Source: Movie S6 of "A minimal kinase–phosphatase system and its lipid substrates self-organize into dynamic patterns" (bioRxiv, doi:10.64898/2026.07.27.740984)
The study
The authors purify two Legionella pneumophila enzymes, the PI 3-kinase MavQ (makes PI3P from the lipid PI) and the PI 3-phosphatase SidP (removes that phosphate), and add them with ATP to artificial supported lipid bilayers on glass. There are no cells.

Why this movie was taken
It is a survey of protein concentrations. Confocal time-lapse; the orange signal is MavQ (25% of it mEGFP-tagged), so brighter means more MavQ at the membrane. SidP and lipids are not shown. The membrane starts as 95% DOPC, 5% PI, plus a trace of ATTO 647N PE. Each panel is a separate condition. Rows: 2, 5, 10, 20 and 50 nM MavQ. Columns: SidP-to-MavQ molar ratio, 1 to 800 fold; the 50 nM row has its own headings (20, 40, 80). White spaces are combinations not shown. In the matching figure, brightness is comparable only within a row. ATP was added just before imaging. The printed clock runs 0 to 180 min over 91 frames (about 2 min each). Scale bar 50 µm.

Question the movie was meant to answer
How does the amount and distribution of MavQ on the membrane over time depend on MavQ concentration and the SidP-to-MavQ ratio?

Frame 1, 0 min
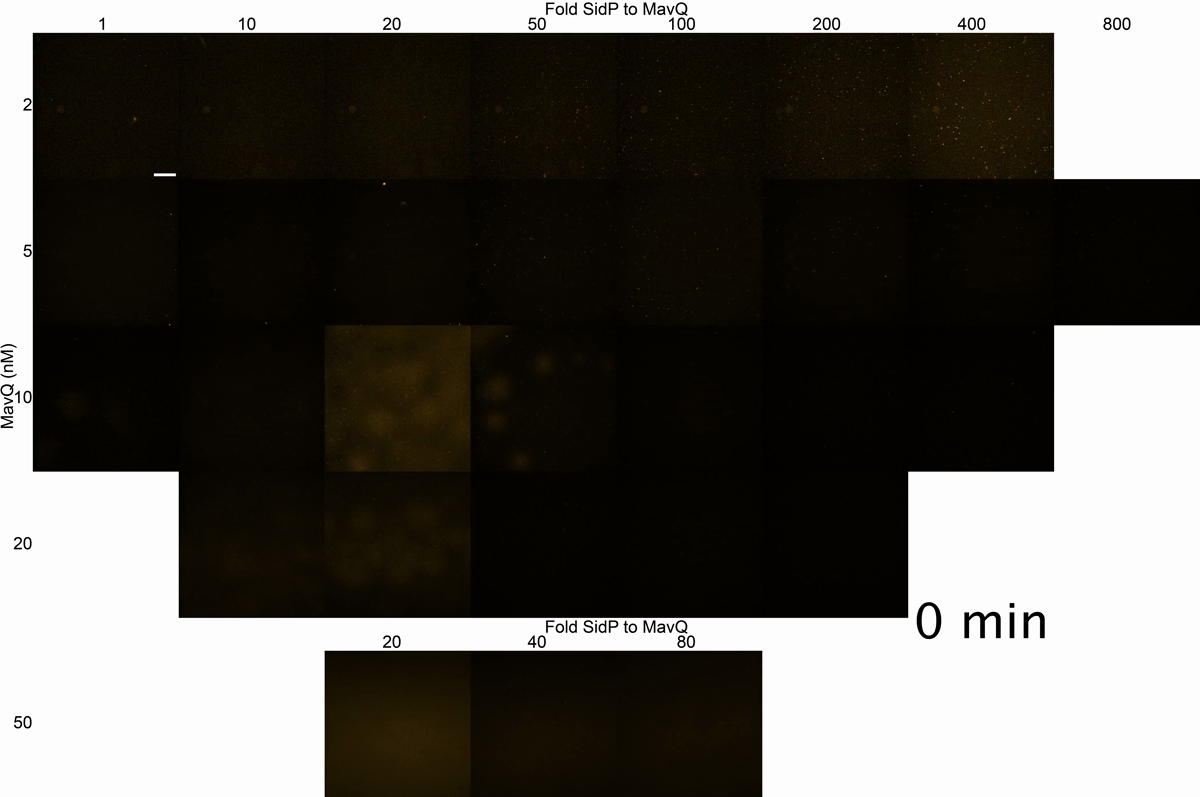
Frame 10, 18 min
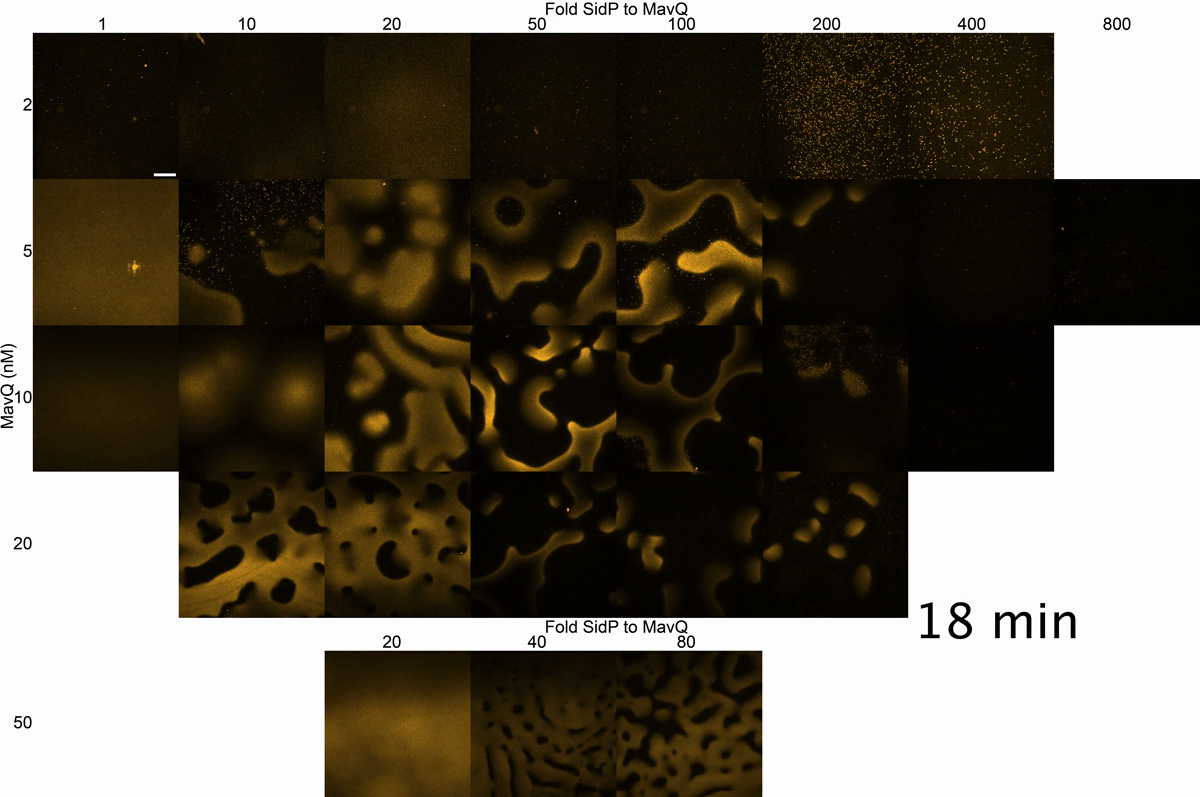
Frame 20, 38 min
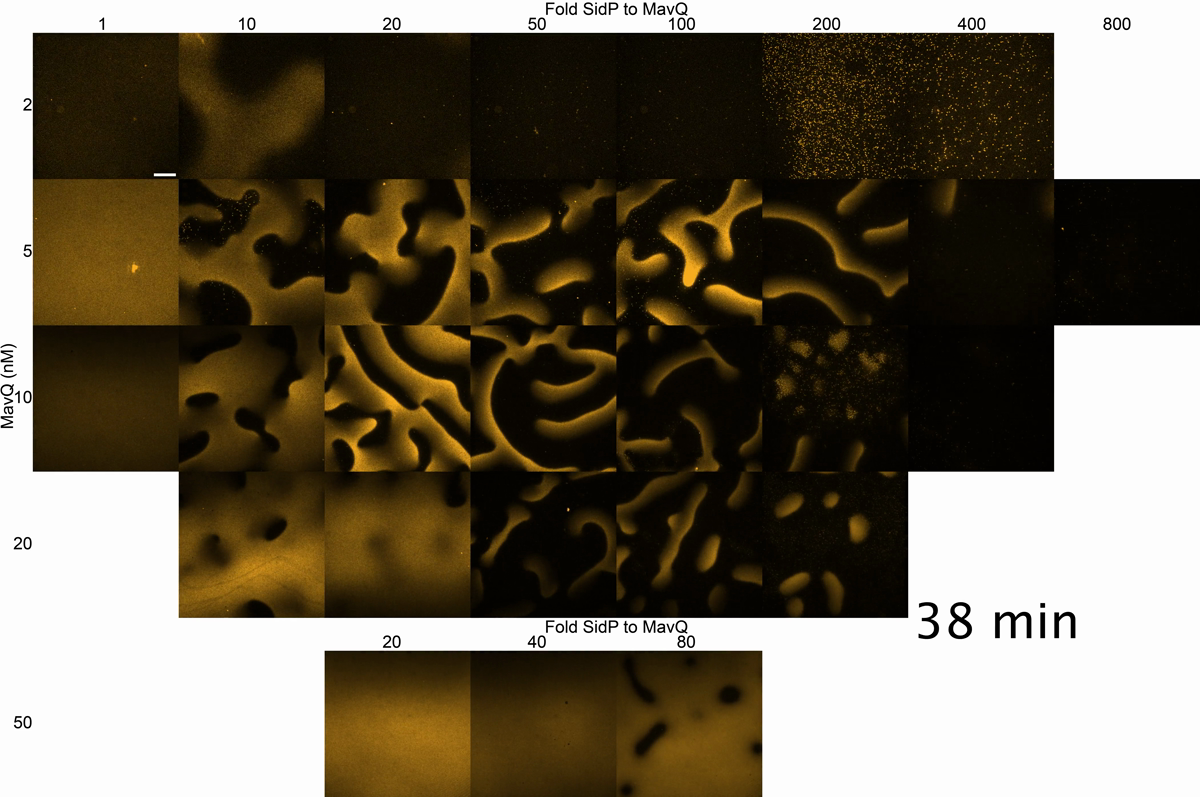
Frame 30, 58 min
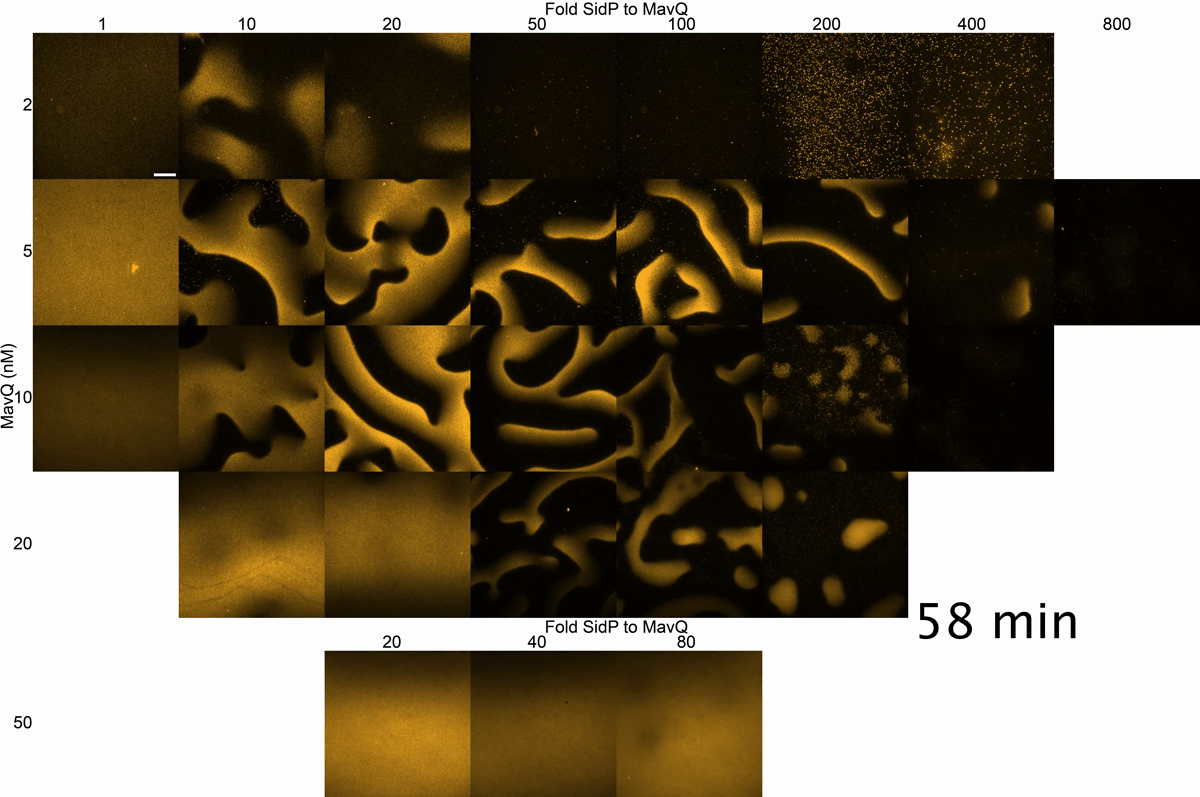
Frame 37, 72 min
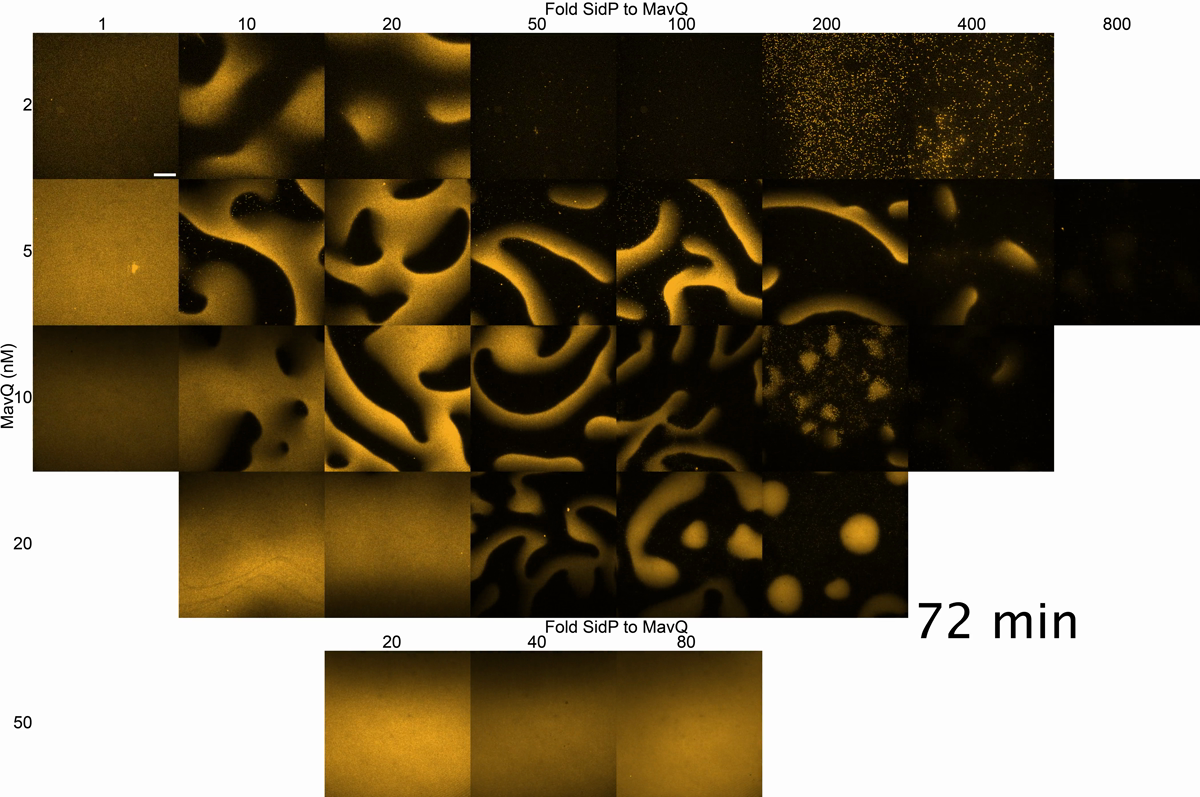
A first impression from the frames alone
The first MavQ haze collapses across a whole field far faster than the later waves travel. Frames show a field-wide MavQ haze lost within one or two frames, leaving a few islands. Each field is roughly 300 µm wide by the scale bar, and later fronts move at about 4-5 µm/min, so one such front would need about an hour to cross. The collapse is therefore probably not an ordinary travelling front. It may be a near-synchronous local switch (SidP brake or PI loss passing a threshold everywhere) or a fast phase wave. The collapse also comes later as MavQ is diluted, which suggests a shared internal clock. The 1-fold membranes rise without it.

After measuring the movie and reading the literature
First protein coat clears too fast for waves
In 9 of 22 pattern-forming conditions, the first faint coat of the enzyme MavQ on an artificial membrane is stripped from 42-100% of a 0.3 mm field within one two-minute frame, several times faster than the later waves travel; why it clears this way was not tested.

The deciding test could not be run: frames are 2 min apart and SidP is not shown, so the cause of the event is untested.

MavQ makes PI3P and binds it, so it should spread over a membrane; SidP removes PI3P and should undo this. The paper describes patches, then waves of about 4-8 um/min. The first minutes look different. In 9 of 22 patterning panels a weak MavQ haze is lost from 42-100% of the field in one frame interval; four more lose 20-40%. The same measure never exceeds 13% in frames 31-91 and is zero at 1-fold SidP in the 5 and 10 nM wells. In the nine, cleared pixels lie 71-127 um (95th percentile) from any dark pixel or the edge of view, so a front from there would need at least 36-64 um/min. In 2 nM 20-fold the dark area goes 0, 11, 85% of the field at 20, 22, 24 min. The observation stands; 'most membranes' is generous, and the 50 nM first frames may be solution glow. One partial case, 5 nM 50-fold, has edges moving only about 10-15 um/min.

The interpretation is partly right. Sharp edges precede some clearings, and in 8 of 15 first collapses the pixels lit last are retained best (rho 0.46-0.64). That favours a phase-like wave: patches light almost together and each clears after a delay. But 6 of 15 show no significant order, the retention score is partly tied to brightness, a second age proxy gave mixed signs, and so did brightness in S7. Simultaneous loss or an unusually fast trigger front remain open.

Loss of the lipid pool is unlikely in the one movie that can show it: in S13 the PI3P probe leaves with MavQ while labelled PI falls equally in cleared and kept areas. In 10 nM 20-fold the membrane relights and largely clears again.

The 'shared clock' is weak. Collapse is later in dilute MavQ, but start times are staggered, lit duration depends only modestly on MavQ and ratio, and the same nominal condition differs between S6 and S7 in both size and time of loss.

It repeats in 4 of 12 panels of S7 and partly in S13; in S3 only patches vanish, judged by eye. Figs. 1, S2, S3 and S4 and the text read omit this window; Figs. 3, 4, S6 and S7 were not opened.

Commitment: the fast first clearing is real; a delay-driven, phase-like wave is the leading reading at about 50%. Such start-up behaviour is familiar in oscillatory media (general knowledge), so I call it a new case of a known kind.

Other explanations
1. Near-synchronous local switch without ordering (about 30%). For: 10 nM 20-fold and S7 10 nM 10% PI go fully dark in one interval; no significant order in 6 of 15 collapses. Against: edges seen one frame before; 8 of 15 ordered (with the caveat on that score). 
2. True trigger front, faster while the haze is marginal (about 15%). For: sharp front entering 2 nM 20-fold at 22 min. Not separable at 2 min. 
3. Many ordinary-speed holes (under 3%). At 8.4 um/min a hole reaches 17 um radius in an interval; clearing 0.67 of the 2 nM 20-fold field needs about 80 non-overlapping holes (inference), while few are seen. 
4. Loss of the PI/lipid pool (about 2%). In S13 the PI3P probe falls in cleared pixels (97.2 to 85.8) and rises in kept (93.0 to 100.6), whereas TMR-PI falls alike in both (132.0 to 123.5; 125.2 to 116.5). One movie, display values, 0.1% tracer; the tracer pools PI with PI3P, so conversion of PI is not tested. 
5. Mixing, focus, splice or scaling: open for the 50 nM first frames; elsewhere panels clear at different times, with internal edges, brightening survivors and static specks kept.

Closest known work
Nearest paper opened: the source preprint itself (PMC13483921; the PMC record is a short abstract; read through its PDF). Same system; it reports waves and their speeds. What is left as new: the fast first clearing before those waves. 
Not opened, search openings only: PMC3854456 (Min protein patterning model) and PMC8155659 (MinD affinity gives standing-wave oscillations on flat membranes): same class of membrane binder plus remover, different proteins, no lipid turnover. PMC7755385 (mitotic waves in egg extract start where the clock is fastest): same general idea, other system. 
From memory, untested: early synchronous Min oscillations or bursts before waves, and phosphoinositide phase waves in mast cells; searches did not return them, so novelty beyond the source paper is not established.

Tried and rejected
Panel mean as the measure: surviving islands brighten and hide the loss. Hole equivalent radius in 5 nM 50-fold as speed: the hole merges with a dim area. Age order as a general rule: fails in 6 of 15 collapses. 'Shared clock': collapse time scales as MavQ^-0.50 (permutation p 0.004), but wells were lit to different degrees at frame 1; lit duration gives MavQ^-0.28 (p 0.049) and ratio^-0.20 (p 0.033), uncorrected. It also fails between nominal replicates: 10 nM, 5% PI, 50-fold loses 0.66 at 2-4 min in S6 but at most 0.21 at 18-20 min in S7; 20 nM, 5% PI, 50-fold loses at most 0.16 in S6 but 0.64 at 0-2 min in S7. Simulation S20: unusable.

